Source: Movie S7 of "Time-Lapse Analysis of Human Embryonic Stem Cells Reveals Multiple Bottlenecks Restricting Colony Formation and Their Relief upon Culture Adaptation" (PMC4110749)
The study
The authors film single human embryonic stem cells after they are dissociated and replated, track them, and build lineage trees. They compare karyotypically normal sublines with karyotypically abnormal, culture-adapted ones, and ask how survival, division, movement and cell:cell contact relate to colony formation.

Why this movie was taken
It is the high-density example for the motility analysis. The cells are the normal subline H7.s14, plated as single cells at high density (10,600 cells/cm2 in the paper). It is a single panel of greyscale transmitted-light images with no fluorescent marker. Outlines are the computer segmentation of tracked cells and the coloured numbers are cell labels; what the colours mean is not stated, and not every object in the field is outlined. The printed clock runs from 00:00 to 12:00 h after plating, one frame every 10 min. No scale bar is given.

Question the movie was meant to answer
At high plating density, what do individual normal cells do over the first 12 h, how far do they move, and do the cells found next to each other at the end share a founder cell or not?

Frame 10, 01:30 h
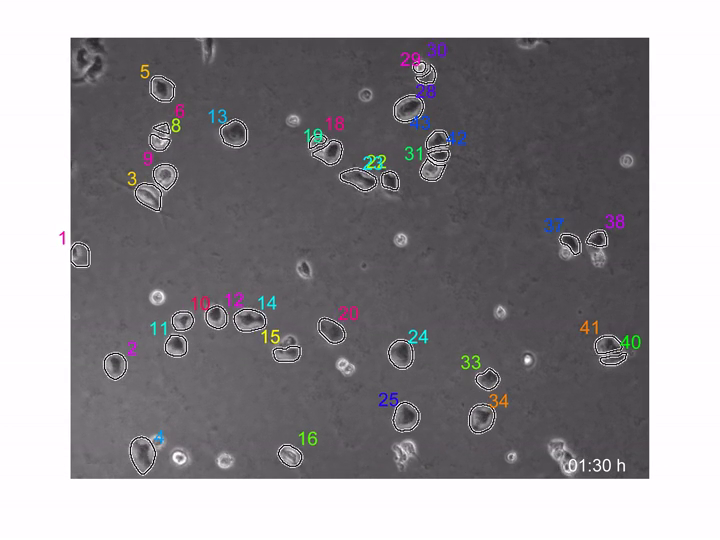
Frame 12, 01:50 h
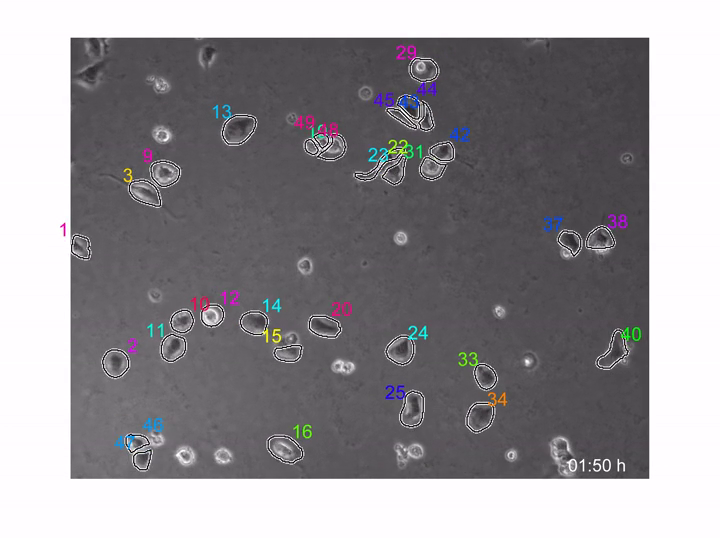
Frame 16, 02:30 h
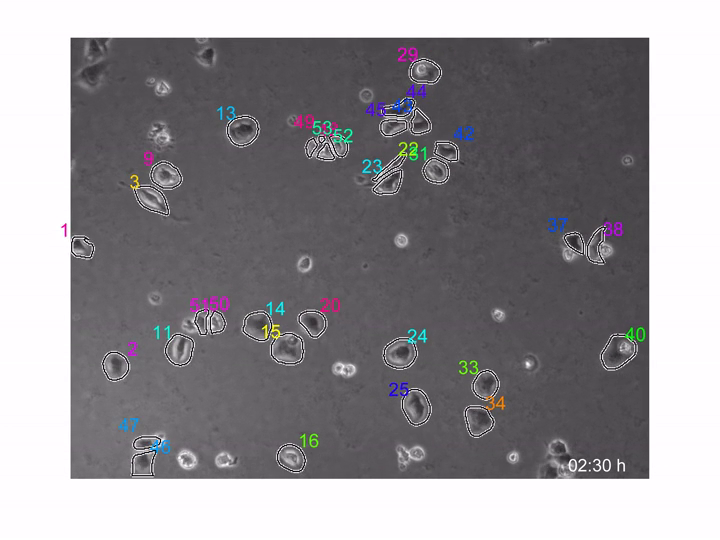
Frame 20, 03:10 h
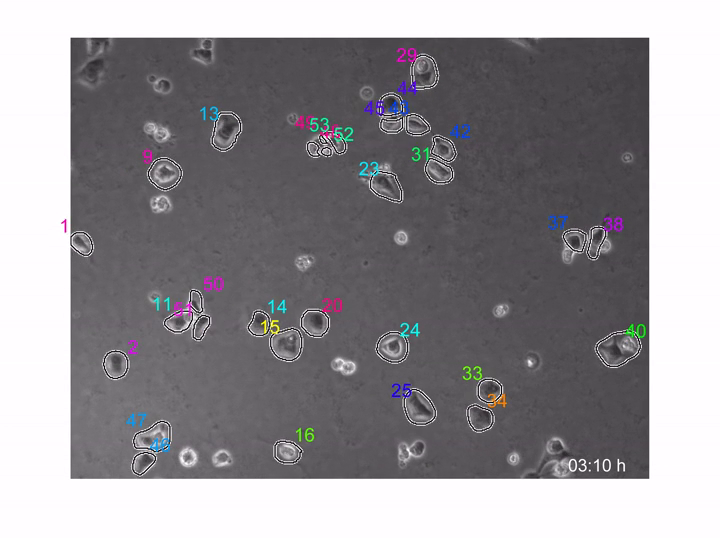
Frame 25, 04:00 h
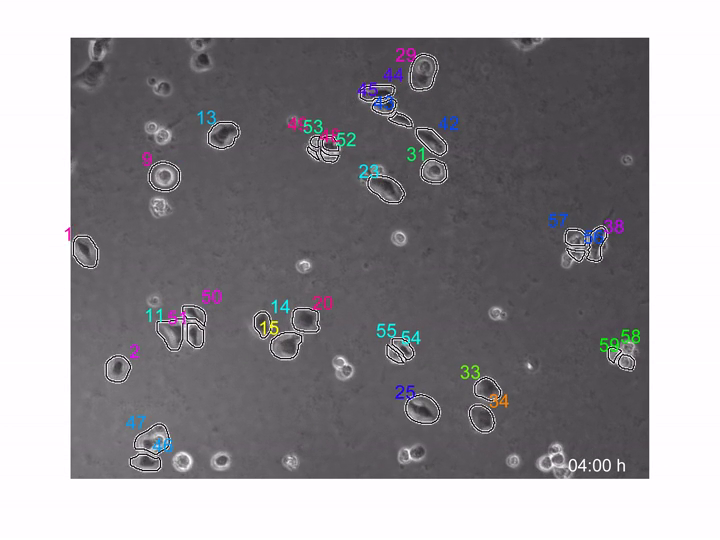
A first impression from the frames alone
Founders that divide early keep their lineages; those that do not divide are mostly lost. Tallying the labels, 12 of the 14 dividing founders still have labelled descendants at 12:00 h (lost: 32 and 25), against 6 of the 22 that never divide (1, 11, 13, 20, 23, 33). A cell must survive in order to divide, which inflates this. But a landmark at 05:10 h still shows a gap: of the 23 daughters then alive only 43 and 45 are later lost, while of the 11 undivided founders 2, 29 and 31 are lost and 25 dies as 66/67. Inference: founders plated near mitosis may tolerate dissociation better, healthy cells may simply do both, or rounding and respreading may renew adhesion. The background treats survival and division as separate bottlenecks; this suggests they are coupled through cell-cycle phase at plating.

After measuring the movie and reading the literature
Early-dividing stem cells survive, mostly a counting effect
In this 12-hour film 12 of 14 dividing stem cells but only 6 of 22 non-dividing ones still have labelled cells at the end, yet a model in which dividing gives no protection reproduces most of that gap, and the remainder is borderline in this single field.

Human embryonic stem cells die heavily after separation and replating. The first reader noticed that dividing founders mostly keep descendants while non-dividing ones are mostly lost, and proposed that survival and division are linked through cell-cycle phase. This movie has no phase marker, no replicate and no time beyond 12 h, so that cause cannot be tested in it.

The counts are right: 12 of 14 dividing founders keep labelled descendants, against 6 of 22 that never divide. Many losses are visible fragmentation and several splits follow clear rounding. Labels in the crowded 29/43/44/45 group are unsafe.

The contrast is weaker than it looks. Half of the undivided losses occur within 2 h, before almost any cell has divided. A model with one shared death rate, where dividing gives no protection, produces a gap of 0.50 against 0.58 observed, and a gap at least as large in 27% of runs.

A residual remains open. At 05:10, 2 of 23 daughters against 4 of 11 undivided cells are later lost, p=0.07 per cell and 0.15 per lineage. One-sided simulations give 0.02 to 0.06, and dropping the crowded group gives 0.03 per cell but 0.21 per lineage. These lean against a pure counting effect. Yet the landmark was chosen by the first reader, other hours reach p=1, and the rate ratio of 0.36 has an interval of 0 to 1.24. Contact is a confounder: touching undivided cells lose 0 of 3, isolated ones 4 of 8, too few to decide.

Other movies are mixed. In S1, the same subline at low density, 2 of 2 daughters die by 12 h against 5 of 16 undivided, and both founders dividing before 12 h are extinct by 28 h; but from 12 to 24 h the comparison runs the reader's way, 0 of 2 against 4 of 10. With ROCK inhibitor (S3), 3 of 3 early dividers reach 12 h and 2 of 3 reach 72 h. S2 and S6 do not test it. At low density 62% of normal first divisions end with both daughters dead, whereas in clumps about 60% end with both dividing.

The biological idea is already printed: sorted G2 cells divide and clone better, and G1 cells are called more sensitive to death on plating. Fig S5 shows these labelled cells; Fig 7 adds motility, not fate. A later study links early proliferation to colony formation.

My judgement: a correct tally, mostly survivorship bias, with an inconclusive remainder whose most likely biology the paper established by better means.

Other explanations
(1) Late-cycle founders tolerate replating better. For: G2/G1 cloning ratio 3.1 in normal cells and the authors' statement that G1 cells are more sensitive to death. Against as a reading of this film: phase is unmarked; founder 10 of S1 divides early and dies by 10.8 h. Real biology 85%; main cause of this tally 10-15%; untested here.
(2) Cell contact. For: at 05:10 touching undivided cells lose 0/3 and isolated ones 4/8; contact raises division (Fig 6F) and clumps survive well (Fig 5). Against: p=0.24; isolated 1, 13, 23, 33 survive. Contributes 45%; cause untested.
(3) Division renews adhesion. Against: 25's daughters fragment in 10 min, 58/59 and 60/61 stay compact; the paper suggests mitotic detachment may cause death. 5%; untested.
(4) Healthy cells do both: 25%, inseparable here.
(5) Tracking errors as sole cause: 5%. Label swaps are seen, but dropping that group strengthens rather than removes the per-cell residual.

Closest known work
Nearest, opened: PMC4110749 (source). Same cells; already reports the G2 advantage at plating and continuing daughter death. Left as new: only a time-dependent death-hazard comparison in this field, which is inconclusive.
PMC4585647 (opened in passages): hPSC time-lapse; granddaughters within 24 h strongly correlated with colony formation; survival and mitoses correlated with initial neighbours. Same association; no landmark test or cycle sorting in the passages read.
PMC5428844 (abstract only): motion and survival of single and paired hESCs. PMC6414319 (abstract only): blebbing as an attachment bottleneck.

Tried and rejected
Repeated frames: no identical consecutive pair. False divisions as the whole cause: rounding is visible in several. The naive test, p=0.0016: rejected because equal hazards give a similar gap. A single landmark: replaced by an hourly sweep. My earlier statement that S2 and S3 both agree: withdrawn, S2 is uninformative. My earlier claim that early dividers do not last: narrowed to S1, because S3 has 2 of 3 persisting. Limits: main-movie loss times read by eye to 10-20 min; first simulation treats sisters as independent (rerun with tied sisters); S1 has two founders dividing before 12 h; the published daughter-death data are low density, so they do not directly test this high-density field.

